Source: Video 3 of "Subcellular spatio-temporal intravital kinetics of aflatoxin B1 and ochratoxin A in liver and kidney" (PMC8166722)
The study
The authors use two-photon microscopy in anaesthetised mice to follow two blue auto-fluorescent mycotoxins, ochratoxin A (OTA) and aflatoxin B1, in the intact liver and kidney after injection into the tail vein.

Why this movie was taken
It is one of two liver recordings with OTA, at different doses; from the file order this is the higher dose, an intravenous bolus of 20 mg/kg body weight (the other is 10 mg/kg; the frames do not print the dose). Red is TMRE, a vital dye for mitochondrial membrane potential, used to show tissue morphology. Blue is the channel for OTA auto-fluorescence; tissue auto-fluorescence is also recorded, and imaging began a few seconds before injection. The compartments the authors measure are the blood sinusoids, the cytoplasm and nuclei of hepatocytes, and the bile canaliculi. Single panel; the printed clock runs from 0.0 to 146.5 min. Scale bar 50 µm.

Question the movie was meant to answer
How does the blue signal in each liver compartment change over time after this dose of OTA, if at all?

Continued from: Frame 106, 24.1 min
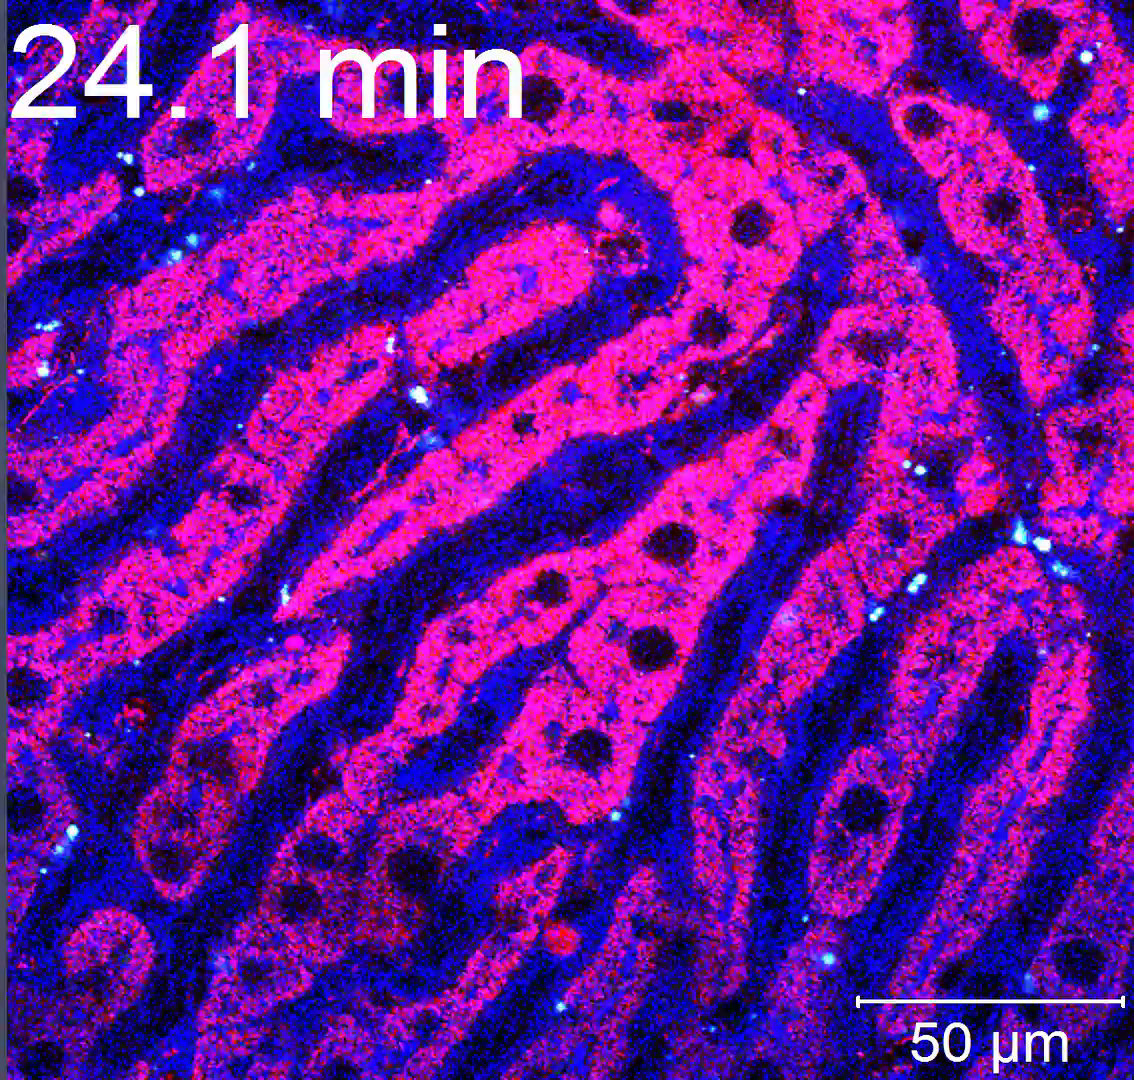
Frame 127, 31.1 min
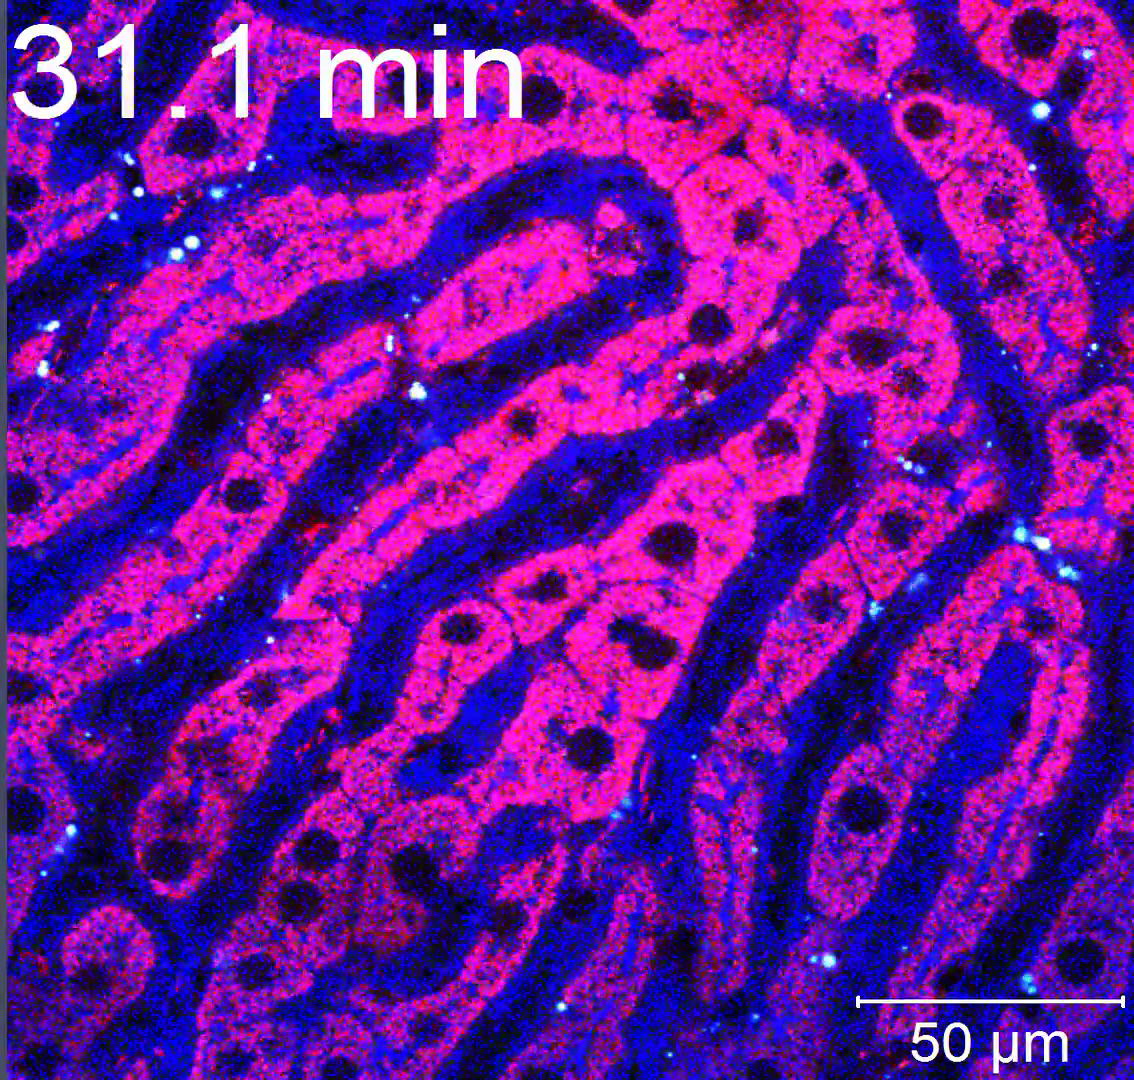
Blood, hepatocytes and bile hold OTA near their previous levels. The canaliculi remain brighter than the cytoplasm on either side, by about a quarter, as thin lines one to two micrometres wide that are poor in TMRE and run between rows of nuclei, most clearly at the lower right and upper left. Their contrast neither grows nor fades, so secretion and bile flow are probably balanced. A focal shift sharpens some of them and brings new nuclei into view, including one beside a central nucleus, so this is not division.

The nuclei remain well below the cytoplasm, at their early plateau.

The compact TMRE-bright body lets go. It holds its place until about 29 min, sits about 5 µm farther along its sinusoid at 29.5 min, and is gone in the next view 20 seconds later while the surrounding tissue is unchanged. Detachment into the blood therefore fits better than a focal shift; it was probably an adherent blood cell. Hepatocytes retain TMRE, so there is no general depolarisation.

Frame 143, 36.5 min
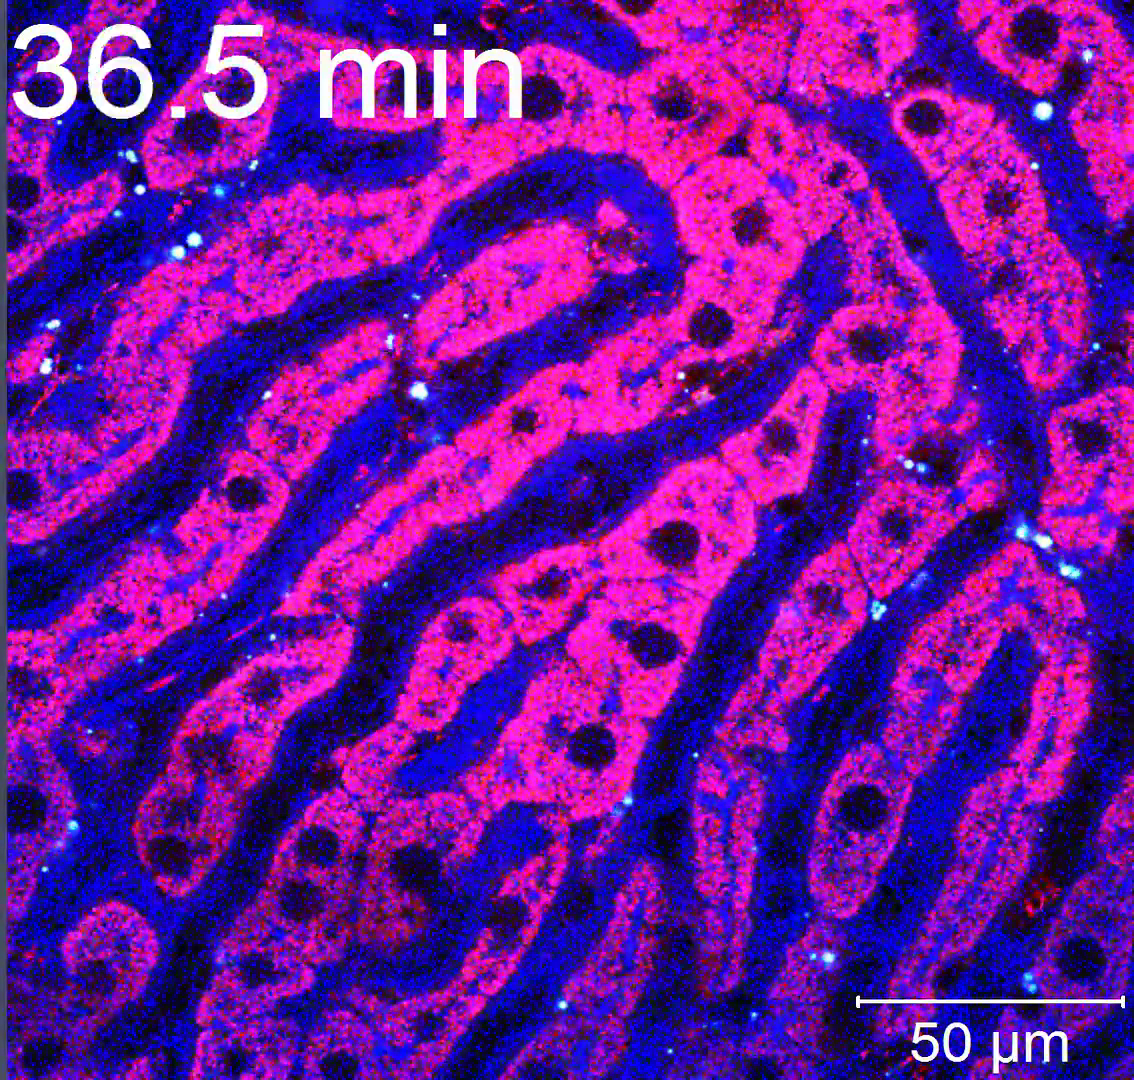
OTA stays in its slow phase, with blood, hepatocyte cytoplasm, nuclei and canaliculi all near their previous levels over these five minutes. The sinusoids vary from moment to moment as dark, probably red-cell-rich streams come and go, but the plasma beside them remains loaded. Slow clearance of albumin-bound OTA would explain this.

The canaliculi persist as thin OTA-bearing lines through small focus changes, and one in the lower-right plates keeps the same forked shape throughout. A stable, branching course between hepatocytes, brighter than the cytoplasm beside it, identifies bile better than random mitochondria-poor cytoplasm would. They grow neither brighter nor wider, so hepatocytes appear to have reached a steady rate of secretion.

In the sinusoid at the lower right, a small TMRE-positive cluster appears by 35.5 min and is larger at 36.5 min, beside a dark, probably red-cell-packed stretch. It is probably a passing or adhering leukocyte or platelets. Hepatocytes broadly retain TMRE.

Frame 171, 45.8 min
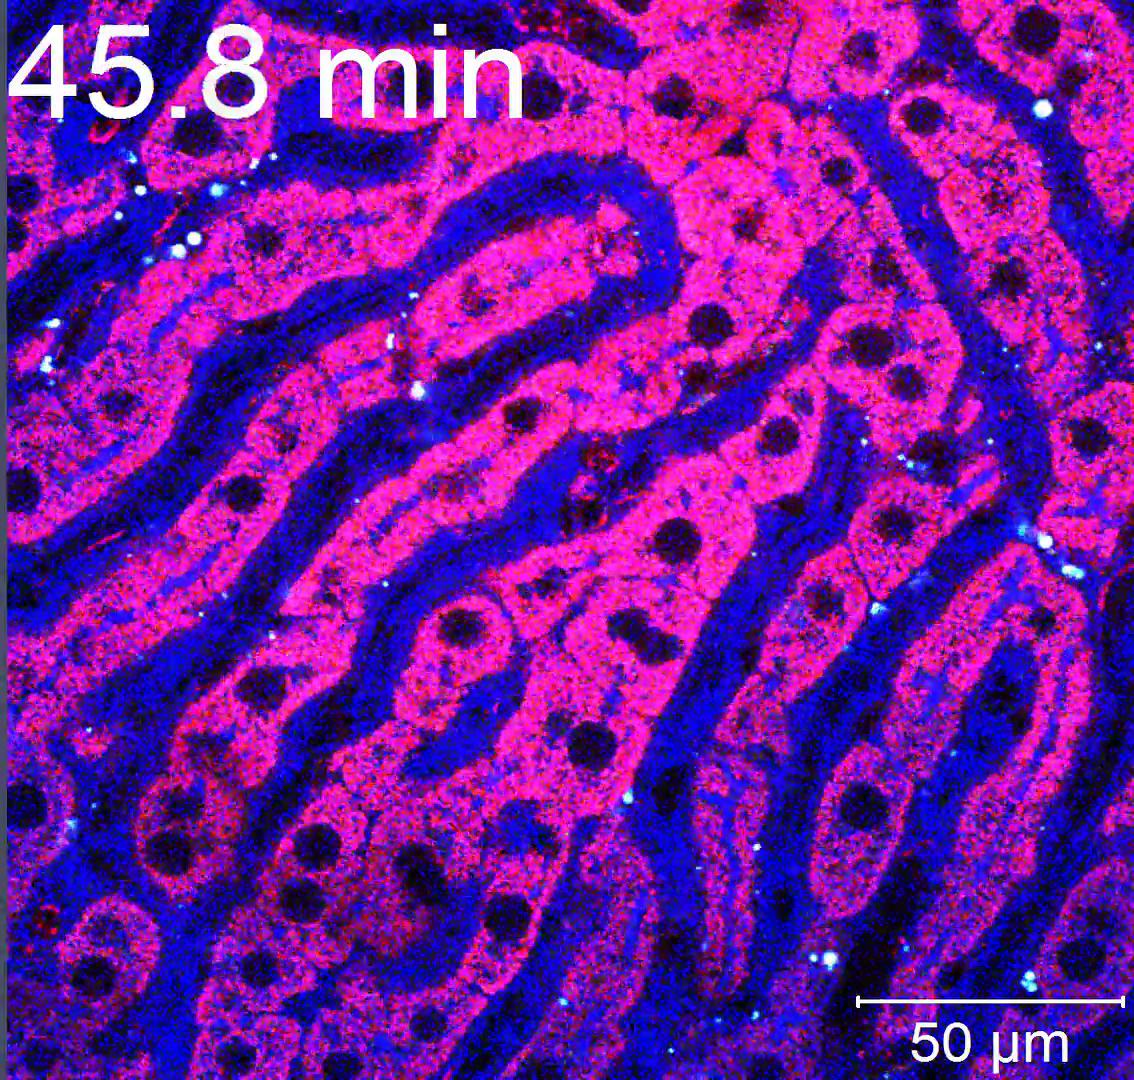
A sinusoid at the lower right begins to lose its plasma. A nearly black zone appears at its lower end soon after 36.5 min and extends along the channel until it fills about a third of the stretch by 45.8 min. Packed or stalled red cells would exclude OTA in this way, since the upper part of the same channel stays loaded.

OTA distribution is otherwise steady: plasma remains loaded, cytoplasm shows no clear gain or loss, and nuclei, including those newly in view, stay well below the cytoplasm at their earlier level. The canaliculi keep their forked and linear courses and their brightness above the cytoplasm, so bile flow probably removes OTA about as fast as hepatocytes deliver it.

Two cells now sit in the central sinusoid. A dark, nucleus-like round body with a small TMRE-positive cap lies against one wall from about 38.5 min, and a ring-shaped TMRE-positive body lies against the other by 41.1 min. They are probably a resident Kupffer cell and an adherent leukocyte. OTA-bearing plasma still passes them. The lower-right TMRE-positive cluster is gone by 38.1 min. Hepatocytes retain TMRE.

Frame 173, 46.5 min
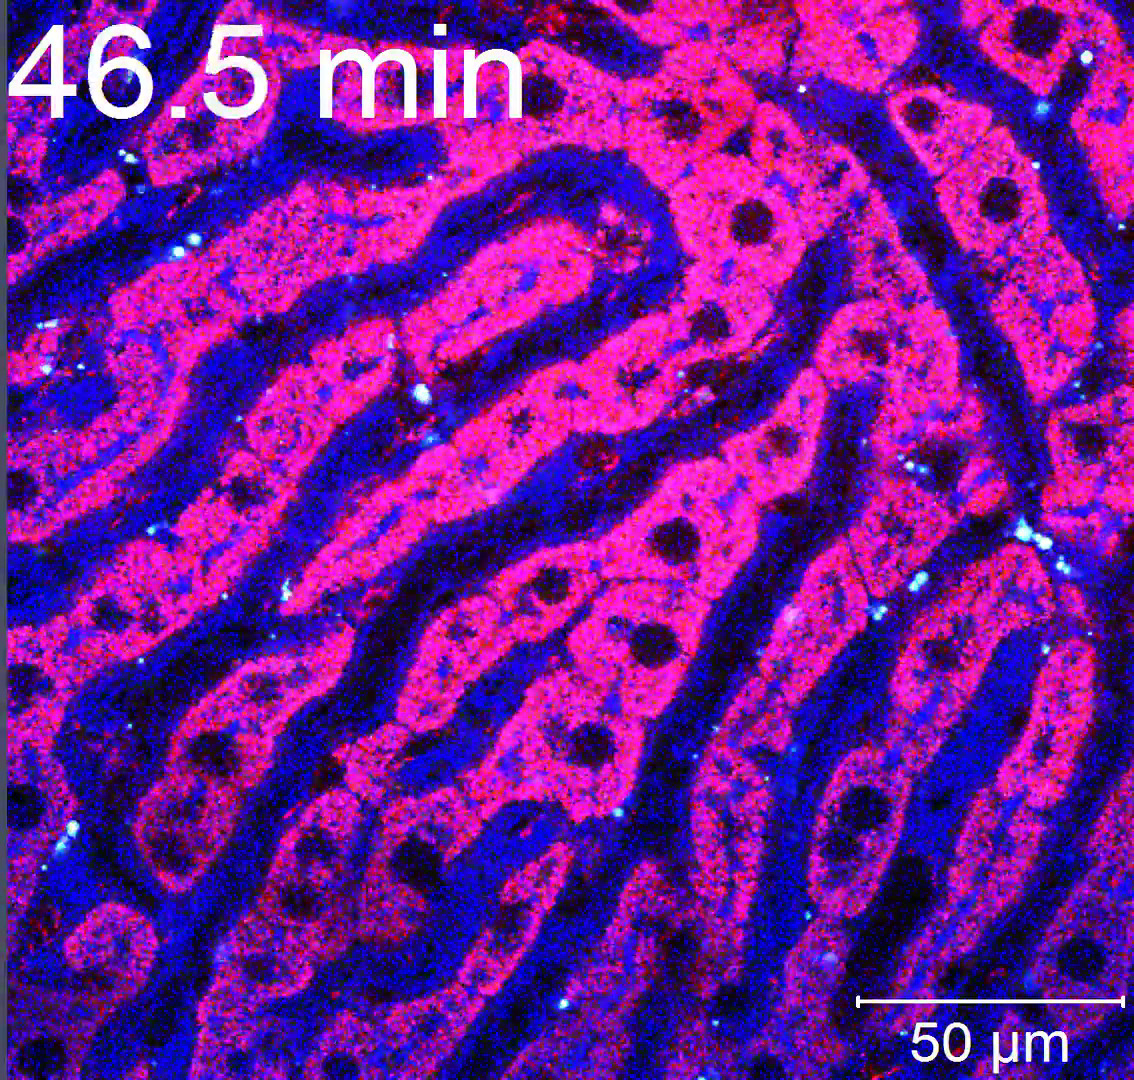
Red-cell traffic, rather than OTA clearance, probably explains a brief darkening of several sinusoids. The broad channel right of centre loses much of its signal by 46.1 min, while the tissue plane is still almost the same, and stays dark-cored at 46.5 min. Short sinusoid segments between the plates remain well filled, so plasma OTA has not fallen everywhere. A bout of denser red-cell flow that displaces plasma fits a change within 20 seconds.

A long TMRE-positive cell or cell cluster lies in a lower-right sinusoid at 46.1 min and is gone by 46.5 min, probably a leukocyte carried by flow. The TMRE-positive body in the central sinusoid remains, though the darker body beside it is no longer visible.

Focus then shifts: two touching nuclear profiles become one, and the forked presumed canaliculus largely leaves view. Its loss therefore does not show bile clearing OTA. Hepatocyte cytoplasm shows no clear gain, newly exposed nuclei remain dark, and TMRE is retained.

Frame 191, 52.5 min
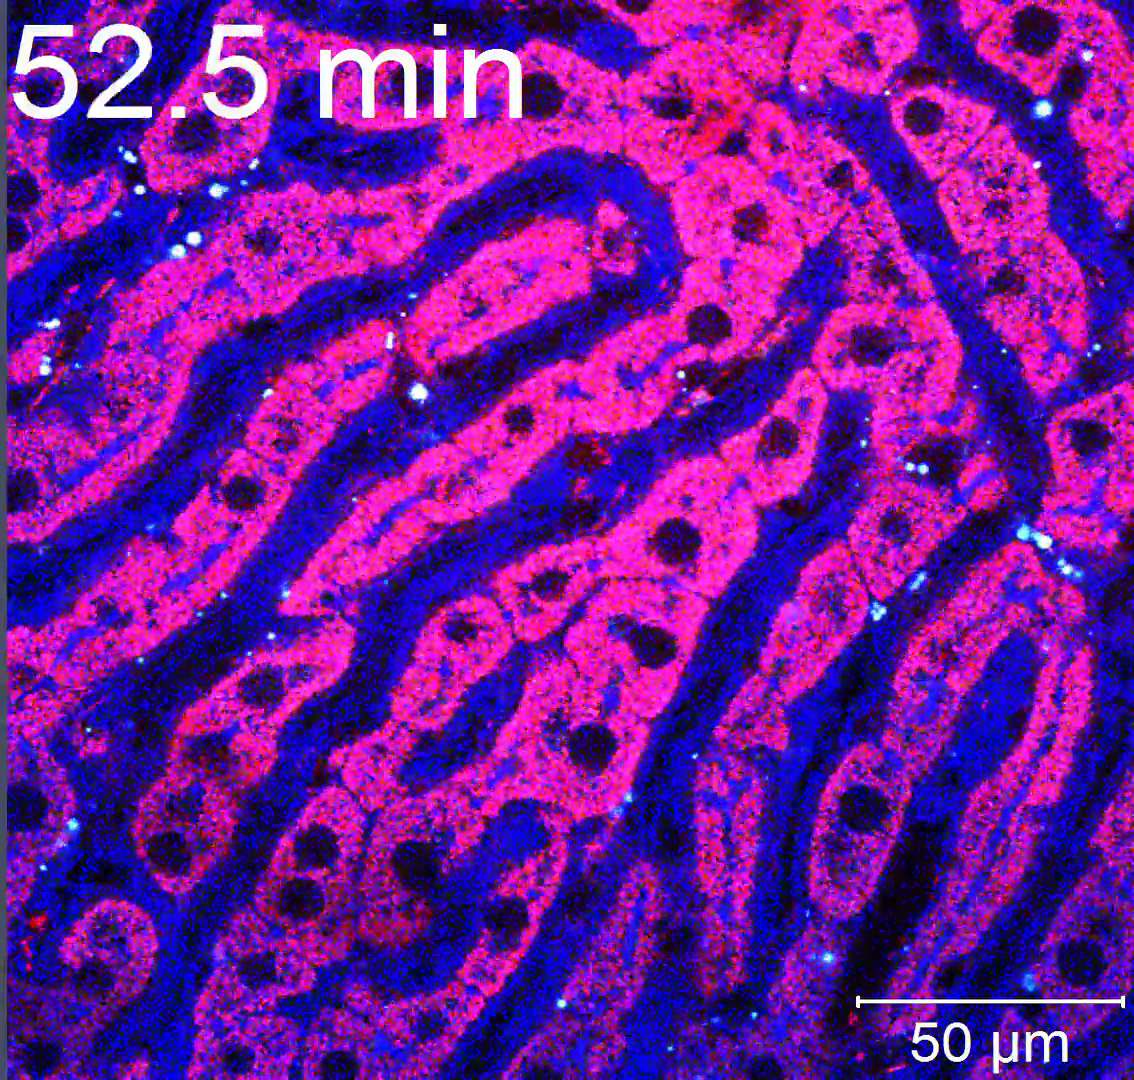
The OTA-bearing plasma again fills much of the channel right of centre and the long central sinusoid, so the dip at 46 min was largely reversible there, as expected from passing red cells rather than OTA clearance. The lower-right stretch behaves differently: its nearly black zone spreads farther along the channel, from about a third to about half of it, though OTA lines its margins. A slowly lengthening column of packed red cells would exclude plasma in this way, but the frames cannot show stasis. The ring-shaped TMRE-positive body in the central sinusoid stays put, and the dark round body against the opposite wall is again visible beside it.

Thin OTA-bearing canaliculi return to view along the lower-right plates, clearest from about 49.5 min, as two nuclei sharpen within one lower-left hepatocyte profile. The shared timing points to refocusing rather than new secretion; the nuclear pair probably marks a binucleate cell, common in mouse liver.

Nuclei remain well below the cytoplasm, and cytoplasmic OTA shows no clear net change. Most hepatocytes keep strong TMRE; a few lower-left cells are dimmer but were already so at 46.5 min, giving no evidence of progressive depolarisation.

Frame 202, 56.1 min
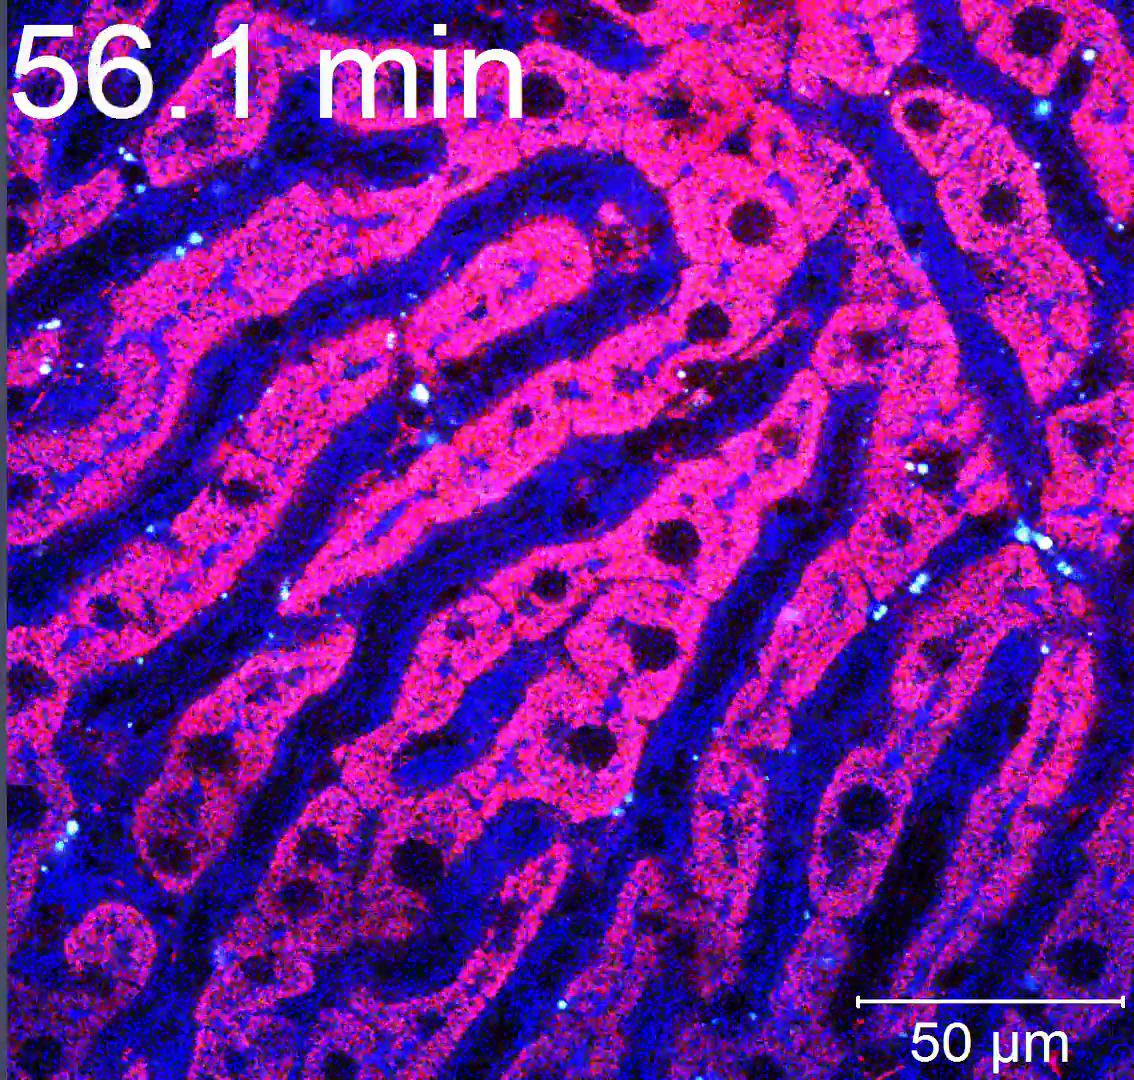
OTA stays in its slow phase while blood cells keep moving through the sinusoids. Plasma remains loaded, but the dark, probably red-cell-rich cores shift and are broader in several left-hand and central channels at 56.1 min. The upper-right sinusoid stays well filled, which argues against a general fall in plasma OTA. The lower-right stretch is still nearly black over about half its length, with OTA along its margins.

The ring-shaped TMRE-positive body leaves the central sinusoid. It shifts along its wall at 54.8 min and is gone from 55.5 min, whereas the dark round body on the opposite wall is still there. Because that neighbour stays in view, detachment explains the loss better than focus, and an adherent leukocyte is the likelier identity for the cell that left.

A TMRE-positive cluster crosses a lower-left sinusoid at 54.5 min, and thin curved streaks appear in nearby channels at 55.5 min. All are gone by the next view, as expected of platelets or leukocytes in flow. Canaliculi at the lower right look fainter as nuclei there change focus. Hepatocyte cytoplasm shows no clear OTA change, nuclei stay well below it, and TMRE is retained.

